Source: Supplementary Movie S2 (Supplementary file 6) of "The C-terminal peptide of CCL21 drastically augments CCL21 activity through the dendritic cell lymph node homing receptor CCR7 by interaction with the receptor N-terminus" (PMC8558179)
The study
The authors work on the chemokine CCL21, its receptor CCR7, and C21TP, a free peptide with the sequence of the positively charged C-terminal tail of CCL21. They test whether the peptide affects CCL21-induced signalling and cell migration.

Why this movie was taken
It is one of a pair comparing mature human monocyte-derived dendritic cells, which naturally express CCR7, exposed to 10 nM CCL21 alone or to 10 nM CCL21 plus 10 µM C21TP. The file has no label; from the file order it is probably the CCL21 plus C21TP condition, but this is not certain. Cells sit in a 3D collagen I gel in a chemotaxis slide between a source and a sink reservoir. Single greyscale transmitted-light view, no fluorescent marker. In the paper's matching still images the chemokine source is to the left; the orientation of this file is not stated. The methods give one image every 2 min for 12 h; this file has 241 frames, so its exact time span is unsure. No scale bar or clock.

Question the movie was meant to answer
How do the dendritic cells move and what shapes do they take under this condition, and is their movement directed?

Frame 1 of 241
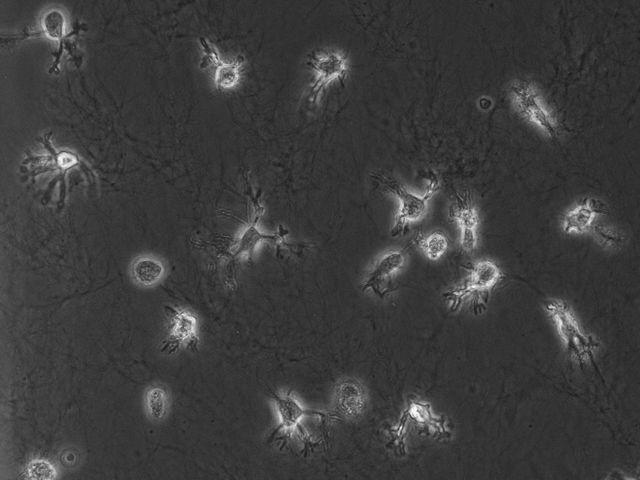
Mature dendritic cells carry antigen from tissue to lymph node by following CCL21 through its receptor CCR7. In other work, CCR7 signals through Gi to bias actin growth toward the chemokine source, while actomyosin contraction squeezes the body and nucleus through matrix pores, often with little need for integrin adhesion. CCL21's basic tail binds glycosaminoglycans and restrains its signalling. The experiment asks whether the free tail peptide, C21TP, changes how these cells respond to a low CCL21 dose; this file is probably the peptide condition.

The cells are dispersed as individuals among the faint collagen fibrils, and most are already actively protruding. Many extend branched arms ending in blunt, finger-like tips that probably probe separate pores, while the compact, refractile body sits behind or between them. Some are polarized, with a fan of protrusions on one side; others, such as the star-shaped cell left of the central cluster, reach several ways at once, as if no front has won. A few are round or oval with almost no arms, so they may be resting, poorly embedded or dying. Several fans point toward the lower edge, but others point elsewhere. One frame shows shape and polarity, not displacement, so directed migration cannot yet be judged.

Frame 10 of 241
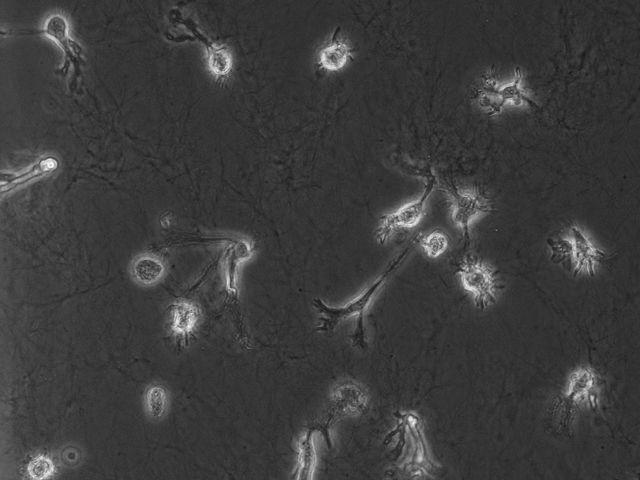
The dendritic cells are choosing between competing fronts: they extend several arms, keep some and withdraw others, and only some cells turn this into displacement. The cell below-left of the central cluster commits most clearly. Its forked front and cell body advance down-left while a long, thin tail stays caught near the round neighbour, so actin-driven protrusion is probably outpacing actomyosin-driven rear release. The far-left fan narrows to leftward processes, and its body follows a short way. The star-shaped cell withdraws its right arm, keeping left and downward arms with little net body travel.

Polarity is readily lost: the cell at the cluster's lower right withdraws its fan into short radial spikes and stays put, while the far-right lower cell moves down, rounds up with spikes, then protrudes downward again. The smooth round cells remain inert, so CCL21 is not mobilizing everyone. Movers head left, down-left or down, so a shared bias is possible, but the interval is too short to establish chemotaxis or a peptide effect.

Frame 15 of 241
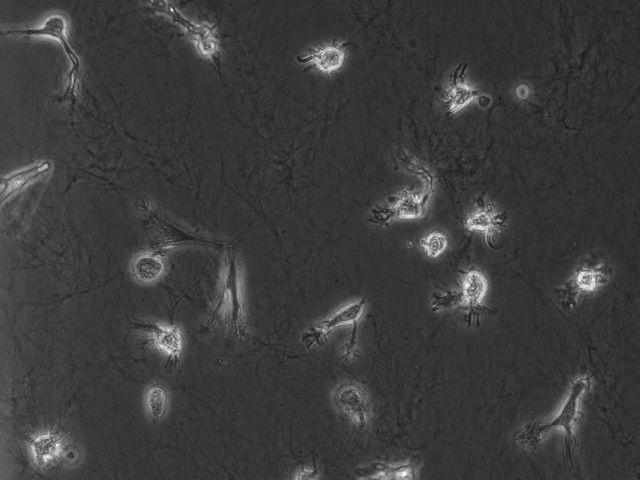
The dendritic cells are now completing the motility cycle: fronts already chosen stay put while the rear lets go and the body is pulled or squeezed forward. The cell below-left of the cluster shows this best. Its long tail detaches late in the interval, and the body shortens into its old fork, leaving a dominant left front and a thinning lower arm, consistent with delayed actomyosin-driven rear release. The star-shaped cell finally gains displacement as its body streams into the downward arm, though its left arm stays spread, so the competition is unresolved.

The far-right lower cell repolarizes from round to a forked front facing down-left. The spiky cell at the cluster's lower right builds a new fan that way, but its body barely moves. The upper-right cell passes over a tiny ring-like body and shifts left, uncovering a second small round body behind it, which may be a small cell it had been covering or a shed fragment. Most movers still go left or downward, but one goes up-left and round cells stay inert; bias is more plausible, not proven.

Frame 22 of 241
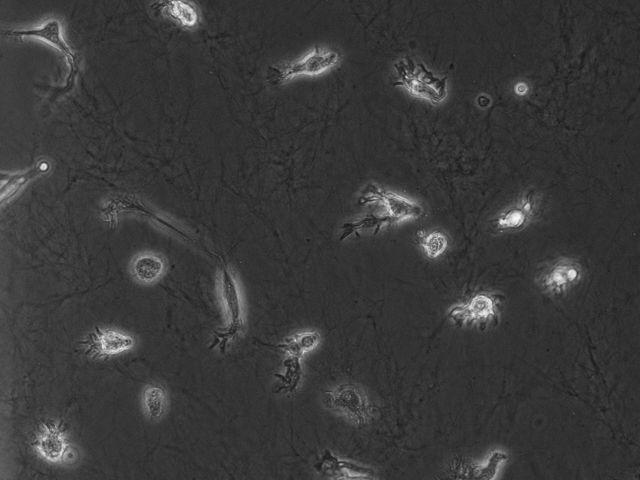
Most dendritic cells now settle front competition in favour of leftward arms, and bodies follow. The forked cell at lower right bends around as its left arm wins over the downward one, then slides quickly down-left to the field's edge. The cluster's upper cell draws its long curved tail into the body while its fan splits into two left-facing arms, fitting actomyosin rear retraction behind actin-driven fronts. The lower-left, upper-centre and upper-right cells also repolarize and shift left, the last leaving its round companion stationary.

Steering remains unstable: the cell below-left of the cluster withdraws its lower arm, then builds a new downward front. The star-shaped cell loses side branches but stretches between left and downward ends, a stalemate, unless it is two touching cells. The two rightmost cells turn bright and lobed, probably leaving the focal plane, though blebbing is possible. Round cells stay inert. A left bias strengthens, but the source side is unconfirmed and a peptide effect needs the paired movie.

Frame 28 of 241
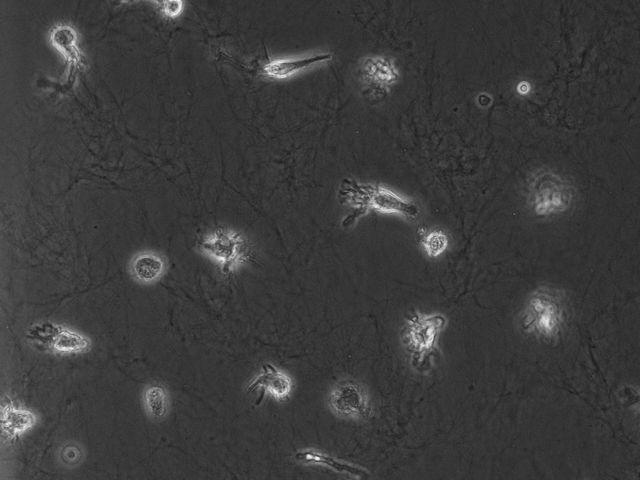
The dendritic cells break stalemates by withdrawing losing arms, then advance in pulses as the body catches up with a surviving front. The star-shaped cell shows the costly outcome: its left and downward ends are both reeled in to a spiky body at their junction. It behaves as one cell, making two touching cells less likely; probably actomyosin contraction pulled in both ends once neither front won.

Below the cluster, the spiky cell holds a rounded body behind a down-left fan, then abruptly pours into it, leaving a small rear knob, as if squeezing through a pore. The lower-left cell rounds up, then rebuilds its fan on the left and advances, suggesting that an external cue or local matrix restores its direction.

Leftward shifts continue in the upper-centre and upper-right cells, but the upper-left cell abruptly drops its left arm and keeps a downward one. The two rightmost cells now blur and spread, favouring focal drift over blebbing. Round cells stay inert.

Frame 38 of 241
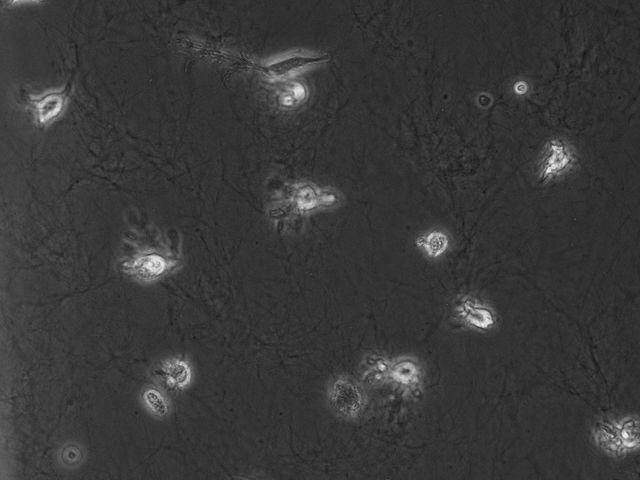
Most dendritic cells now turn polarity into sustained leftward travel, and once a single front wins, body transport is quick. The cluster's upper cell shows the sequence: it keeps two arms while its body lingers, withdraws the lower one, then reels in its rear and slides left, consistent with actomyosin contraction hauling the body into the surviving front. The lower-centre and upper-right cells travel as far, and the two lower-left cells leave past the left edge. The upper-centre cell instead extends a very long left arm while its body stays put, probably held at a narrow pore or anchored tail.

The star-shaped cell reaches the inert round cell and spreads over or around it; contact, overlap in depth and engulfment cannot be separated. The two rightmost cells sharpen again while stationary cells stayed in focus, so they probably moved in depth, correcting my focal-drift reading. One then heads left but the other climbs, and the bottom cell exits down-right. The bias is collective, not absolute, and fits chemotaxis if the source is left.

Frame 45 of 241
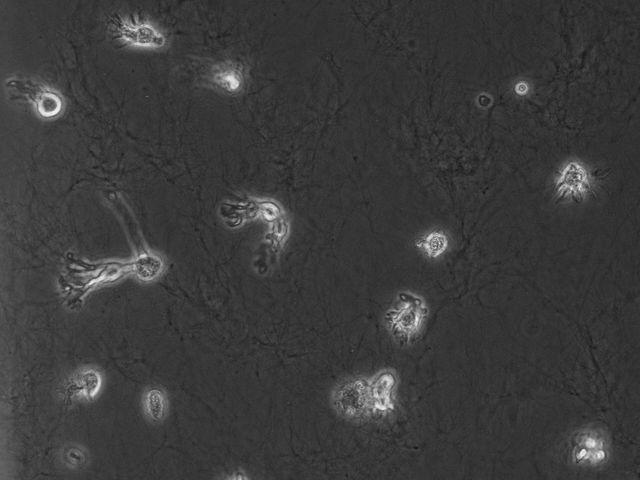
Stored polarity is now cashed in: the upper-centre cell, stalled behind its long left arm, releases its rear tip and its body streams along that arm in an abrupt run. This supports the earlier idea of a held rear or tight pore. The bright cell beneath it follows leftward, perhaps using the same gap.

Elsewhere, front competition sets the pace. The star-shaped cell slides off the round cell it had covered and drives a fingered front left, while a long upward arm persists and its rear stays bent against the round cell. The round cell reappears intact and in place, which rules out engulfment there. The right-centre cell keeps re-forming left-facing arms and advances steadily, then compacts. The central cell reels in its rear knob, but its body bends between left and downward arms.

The lower-left mover passes the inert oval cell, leaving it behind intact. The cell entering the granular cell's neighbourhood now presses against or overlaps that stationary cell. The upper-right cell reverts to radial spikes with little net travel, so the left bias is shared but not universal.

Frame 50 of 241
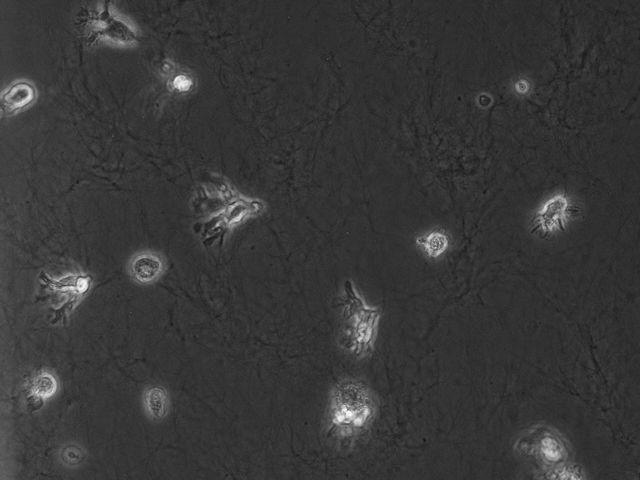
The star-shaped dendritic cell, now at left-centre, resolves its stalemate by giving up the upward arm. It swings clear of the round cell it had been bent around, straightens into a smooth column, then reels in its rear and compacts behind a fingered left front. The round cell stays intact and in place, so it served as an obstacle to be rounded rather than as cargo. Rear retraction probably depends on actomyosin.

The central cell does the same, withdrawing its downward arm before its body slides left and the surviving front widens. The right-centre cell moves left from compact spikes, forks, then broadens again, so a front can be rebuilt without losing direction. The lower-centre cell works around the granular cell's underside, still overlapping it.

Several cells near the left side also shift left, while the upper-right cell goes down-left with spikes still all round. Inert cells stay put, so neither gel drift nor flow explains this shared bias. It fits chemotaxis, if the source is left.

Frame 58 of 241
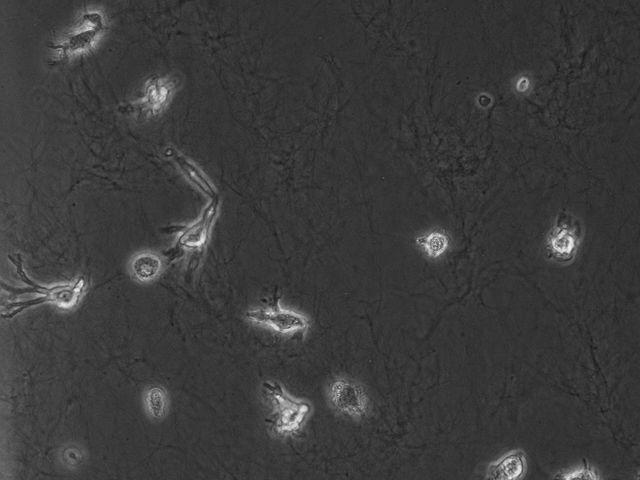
The dendritic cells convert broad exploratory fans into one main direction by letting losing arms become tails. The central fan splits around a hinge, probably a fibre or narrow pore. Its body streams into the lower-left branch while the upper branch thins to a knobbed tip, as expected if it is becoming the trailing end; the tail has not yet been reeled in.

The cell to its lower right withdraws its upward arm, compacts and then travels left behind a new fan. Most side fingers disappear, leaving a spindle. The lower-centre cell pulls clear of the granular cell, which remains in place, so engulfment is ruled out there too.

The left-centre cell instead lengthens its arms to the field edge while its body stays nearly still. Two other left-side cells exit leftward, but the upper-right cell keeps reshaping its radial spikes with only slight downward movement. The cells still share the left bias, though each sets its own timing; this movie alone cannot isolate a peptide effect.

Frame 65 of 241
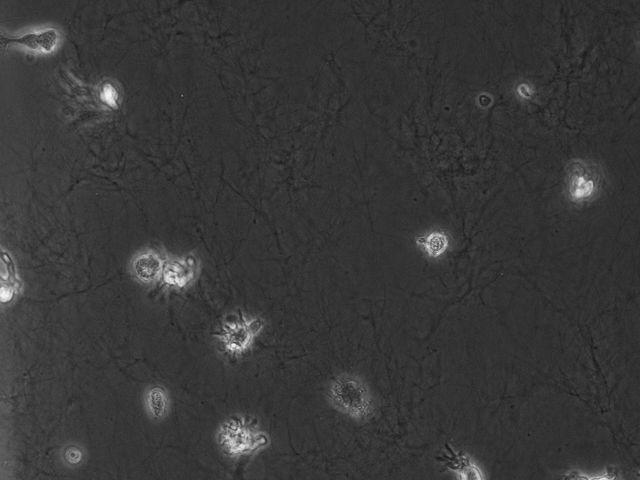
The central dendritic cell now completes the step begun earlier. Its upper branch is pulled around the hinge and steadily shortened into the body, confirming that the losing arm had become a tail. Actomyosin contraction probably drives this. The cell ends compact against the immobile round cell, which stays intact, so the contact may obstruct or detain it.

Its lower-right neighbour repeats the contest, splitting into two fingered fronts. The lower-left one wins, the other trails, and the body then collapses into radial spikes. The lower-centre cell also advances down-left and compacts, so these cells seem to move in cycles of commitment and partial polarity reset.

The left-centre cell finally follows its long arms, withdrawing its rear and almost leaving the field. The uppermost-left cell drops a competing arm and runs left as a spindle. The far-right cell instead climbs slightly rightward and blurs, probably changing depth. The leftward bias persists, but is not obeyed by every cell.

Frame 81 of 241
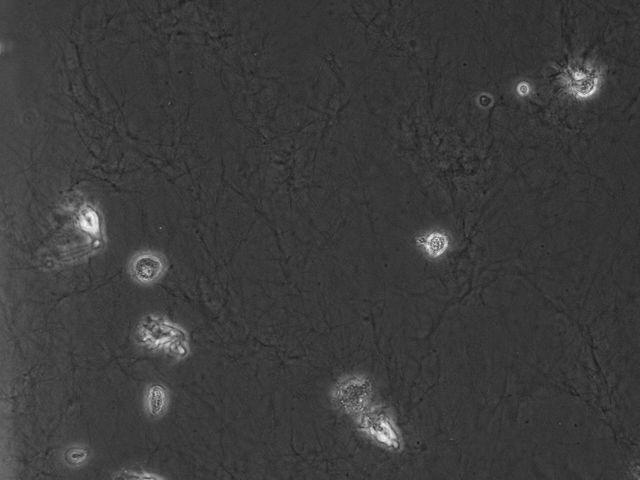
The round cell proves a passable obstacle: the central dendritic cell spreads over or around it, sends out one arm on each side, then withdraws the lower arm and squeezes clear to the left. The contact I thought might detain it was only a brief hold-up, and the round cell stays intact. Once free, the mover keeps an upward arm and shifts up-left, its broad front blurred, probably because it reaches into another depth.

Its lower-right neighbour repeatedly compacts and rebuilds left-facing fingers, making steady leftward progress. The radial-spike stage was therefore a pause that did not erase its direction, perhaps because a sustained external cue restores the front each time. The cell entering from below straightens into a column up-left, forks briefly, then gathers its rear and compacts against the granular cell.

Several left-side cells exit leftward, and the lower-centre cell leaves down-left. The far-right cell instead climbs a long way with spikes all round, so motility and leftward steering are separable here.

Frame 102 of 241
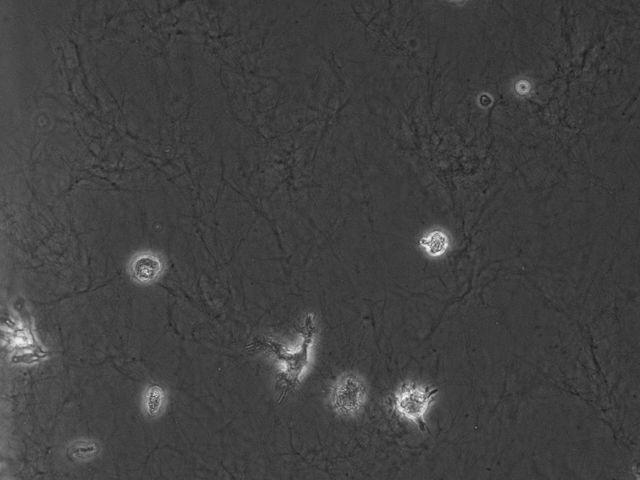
Leftward steering holds to the field's edge, and obstacles only delay it. The former central cell compacts, rebuilds a left fan plus an upward arm, then gives up the upward arm and slips out leftward, rear last. Its lower-right neighbour keeps renewing fingers on its left side and hauls its body behind them until it too reaches the edge. The bottom-left cell exits past the small oval cell.

The cell held against the granular cell spreads under and over it, bends around its lower side, and emerges up-left, leaving it intact. Once free, it splays three arms, so front competition probably restarts after passage. Another cell then enters from below, heading up-left, and stops as a spiky ball nearby, perhaps using the same permissive matrix path.

The far-right cell crosses a small round cell and leaves through the top, drifting left as it climbs, so its steering is weak rather than opposed. The right-centre round cell does not travel: its single small knob slowly shortens and reshapes on the same side, far less activity than the fingers of the movers, so it may be unhealthy or never polarized.

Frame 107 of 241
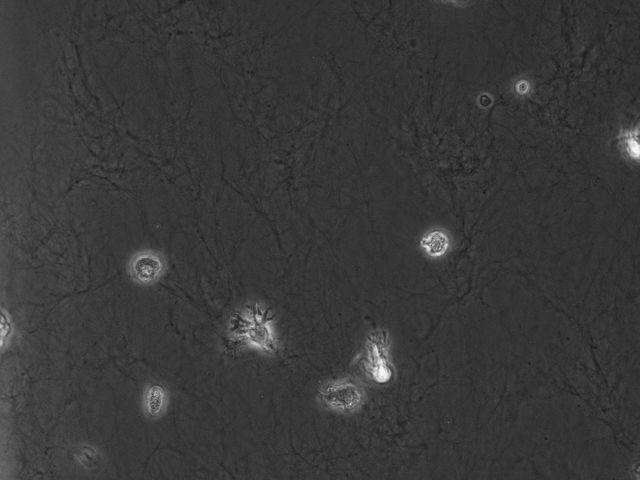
The three-armed dendritic cell settles its contest in favour of the left arm, confirming that front competition restarted after it passed the granular cell. The losing arms fail differently: the lower one shrinks to a rounded bead on a thin stalk, while the upper one lengthens, then smooths, loses its fingers and trails. The body meanwhile streams into the left arm, and both remnants disappear in a fast final step, leaving a compact cell with a fingered up-left fan. Actomyosin contraction probably reels in the upper arm; the bead may be retracted too, or shed out of view.

The spiky cell first reaches down-left toward the granular cell, then drops that arm, moves left and elongates upward along the granular cell's flank, with a bright bulbous rear. It therefore redirects around the obstacle. The granular cell flattens slightly late on, either from pushing or its own activity.

Another cell enters from the right edge as the far-left one leaves. The lowest-left oval cell blurs while its neighbours stay sharp, so it probably changes depth; the other round cells stay put.

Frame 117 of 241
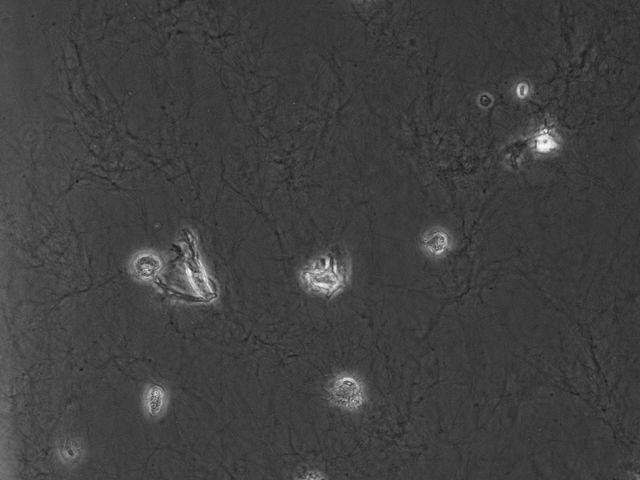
The dendritic cells show that a cleared obstacle leads straight into another run: the cell beside the granular cell compacts, then stretches into a column with a forked upper front and a bright rear knob left behind. The rear then snaps in and the body gathers up-left, as if a pinned rear were freed by actomyosin contraction. The granular cell rounds up meanwhile but keeps changing outline, so pushing and its own activity cannot be separated.

The right-centre round cell changes abruptly with nothing touching it. Within a single frame step, midway through the interval, its bright rim dims and its knob loses its outline, leaving a grainy disc in the same place. Fibres and other round cells keep their contrast, so this is not a focus change; membrane rupture at death is likely, though nothing here reports viability.

The fan-shaped cell sends a fingered arm from its rear, up-right, but soon withdraws it, then splits into upward and left arms; the body begins to enter the upper one, while the left arm touches the left round cell. The cell from the right edge advances left as a spindle, compacts and rebuilds a down-left front, and another skims leftward along the top. The lowest-left oval cell shifts left, back to near where it lay before a neighbour passed it, so gel recoil is as likely as crawling.

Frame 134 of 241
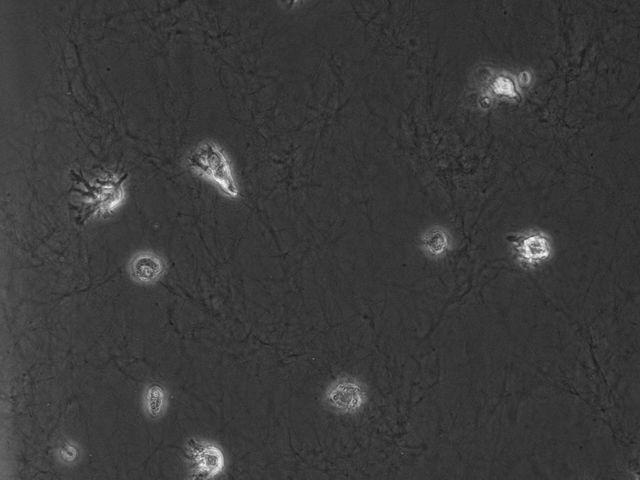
The dendritic cells show that the longest arm need not win: the arm that takes the cell body does. The cell beside the immobile round cell pushes its left arm past it, but its body streams into the upward arm. The left arm is then drawn back around the hinge, leaving a smooth column with a rear knob that snaps in quickly before a new left-facing fan opens. The upper-right cell repeats this, climbing while a long left arm branches, then reeling that arm in and gathering between two small round cells. In other work, dendritic cells retract losing arms when microtubules there depolymerize and RhoA-driven contraction rises, once the microtubule-organizing centre has passed into the winning arm [PMC7265309]; that probably happens here.

The central cell draws in its tail and runs up-left. Newcomers from the right and lower edges move left, so the bias persists. The granular cell keeps changing outline without a neighbour touching it, so its earlier flattening was probably its own activity. The right-centre round cell stays dim and grainy.

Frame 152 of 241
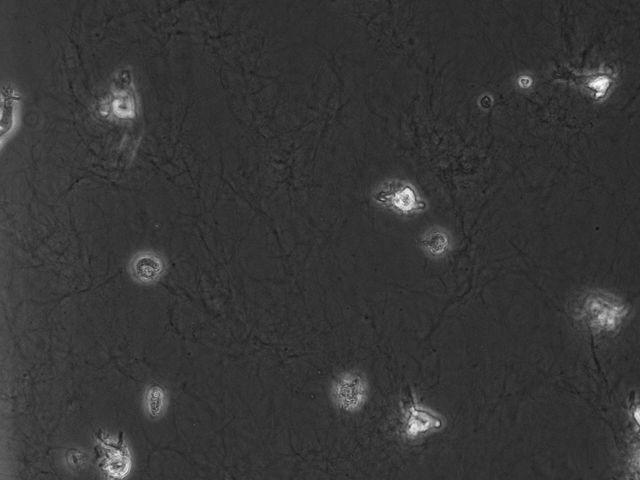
The dendritic cells keep the traffic one-way: they leave by the left and top edges while replacements enter from the right and below, and none visibly enters from the left. Losing a front costs only a pause. The far-left cell splits around a hinge into two arms, reels in the lower one, straightens into a column and reaches the edge. The right-centre cell rounds up and even slips back slightly before running up-left past the granular round cell; this probably reflects a brief collapse of front-rear polarity, after which an external cue restores the front.

Leftward bias still allows climbing. The upper-right cell exits up-left, leaving its two small round neighbours in place, so it did not drag them. A newcomer climbs toward them, then extends a thin left arm. The upper-left cell blurs as its arms point up and down, probably spanning several depths.

The granular cell by the lower newcomer again reshapes before that cell comes near, favouring its own activity.

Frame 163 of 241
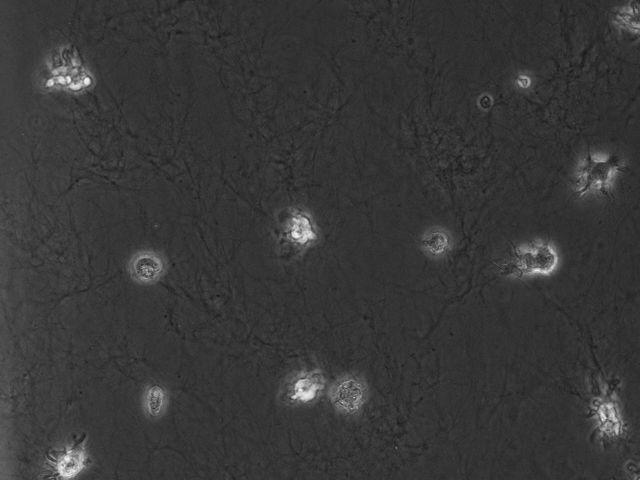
The dendritic cells pass over or around stationary neighbours without carrying them along. The lower newcomer meets the granular cell, overlaps it completely, spreads an arm out of its far side and gathers clear to the left. The granular cell stays in place and intact, so the mover is probably sliding past it at another depth or through compliant matrix, not engulfing it. The lower-left cell now covers the small oval cell, and its passage is unfinished.

Polarity collapse remains reversible. The right-hand cell rounds up with radial spikes while moving up-left, then opens a fresh left-facing fan. The central cell keeps travelling left and slightly down while compact and blurred, so a long arm in focus is not required for transport. The upper-left cell resolves its vertical split into an up-left column, then bunches into bright lobes behind upward fingers, probably by rear contraction.

The upper-right newcomer is the exception: it withdraws its left arm, descends and ends with spikes all round. The leftward bias therefore persists across the population, without dictating each cell's step.

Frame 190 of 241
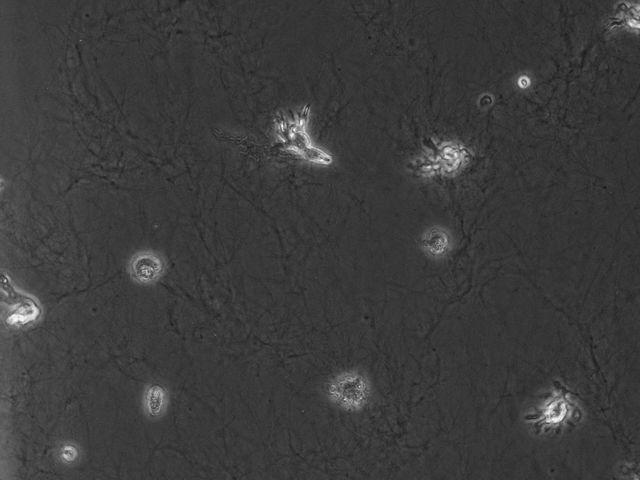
Most dendritic cells now travel left with little arm-building: the central cell and the one that passed the granular cell advance steadily as compact bodies with short left-facing fingers, reaching the left edge. Short fronts therefore suffice for persistent transport. The latter also passes just above the oval cell without moving it, and the lower-left cell leaves the small oval cell behind intact, completing that passage.

Long arms go with delay instead. The lower-right cell sends one up-left while its body stays put, withdraws it, then advances left behind a new arm. The right-hand cell climbs past the right-centre round cell and splits into three. Its two long left arms outreach its body, but an upward fan then opens and the body shifts toward it, trailing a pointed rear; one faint left arm persists, so the contest is unsettled.

The upper-right cell, my earlier exception, dips briefly, then turns up-left and crosses far leftward, so its loss of direction was temporary. An external cue probably restores polarity, though a peptide effect remains untestable here.

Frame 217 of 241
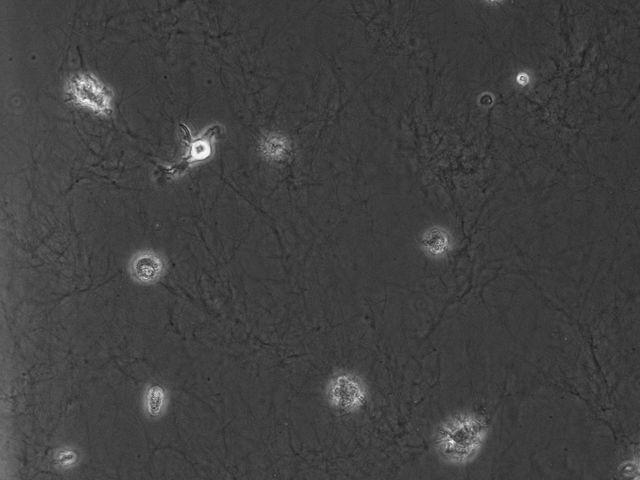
Leftward travel continues in bursts, with cells rounding up and then repolarizing. The right-hand cell commits to its upward fan, draws in its pointed rear and balls up with little net travel. It blurs, probably changing depth, then shoots left. Its faint left arm stays behind: the arm tapers to the cell's rear, gathers at its far end into a spiky granular body trailing a thin thread, and rounds up there. The gel at that spot was empty until the arm arrived, so this is more likely a piece torn off an arm that was not reeled in than a stationary neighbour, though a second cell arriving from another depth is possible. In other work, dendritic cells that fail to retract competing arms break into pieces [PMC7265309].

The upper-right cell spreads over or around this body and clears it leftward, leaving it intact. It then splays two curved upward arms and one down-left, reopening front competition.

The lower-right cell moves down-left, then casts a long forked arm toward the granular cell's underside. Its body barely follows; the arm disappears and the cell rounds up, probably because contraction at the arm won over anchorage.

Another cell enters at the upper right and leaves by the top, heading up-left. Most round cells stay put, so the bias remains active migration, consistent with chemotaxis if the source is left.

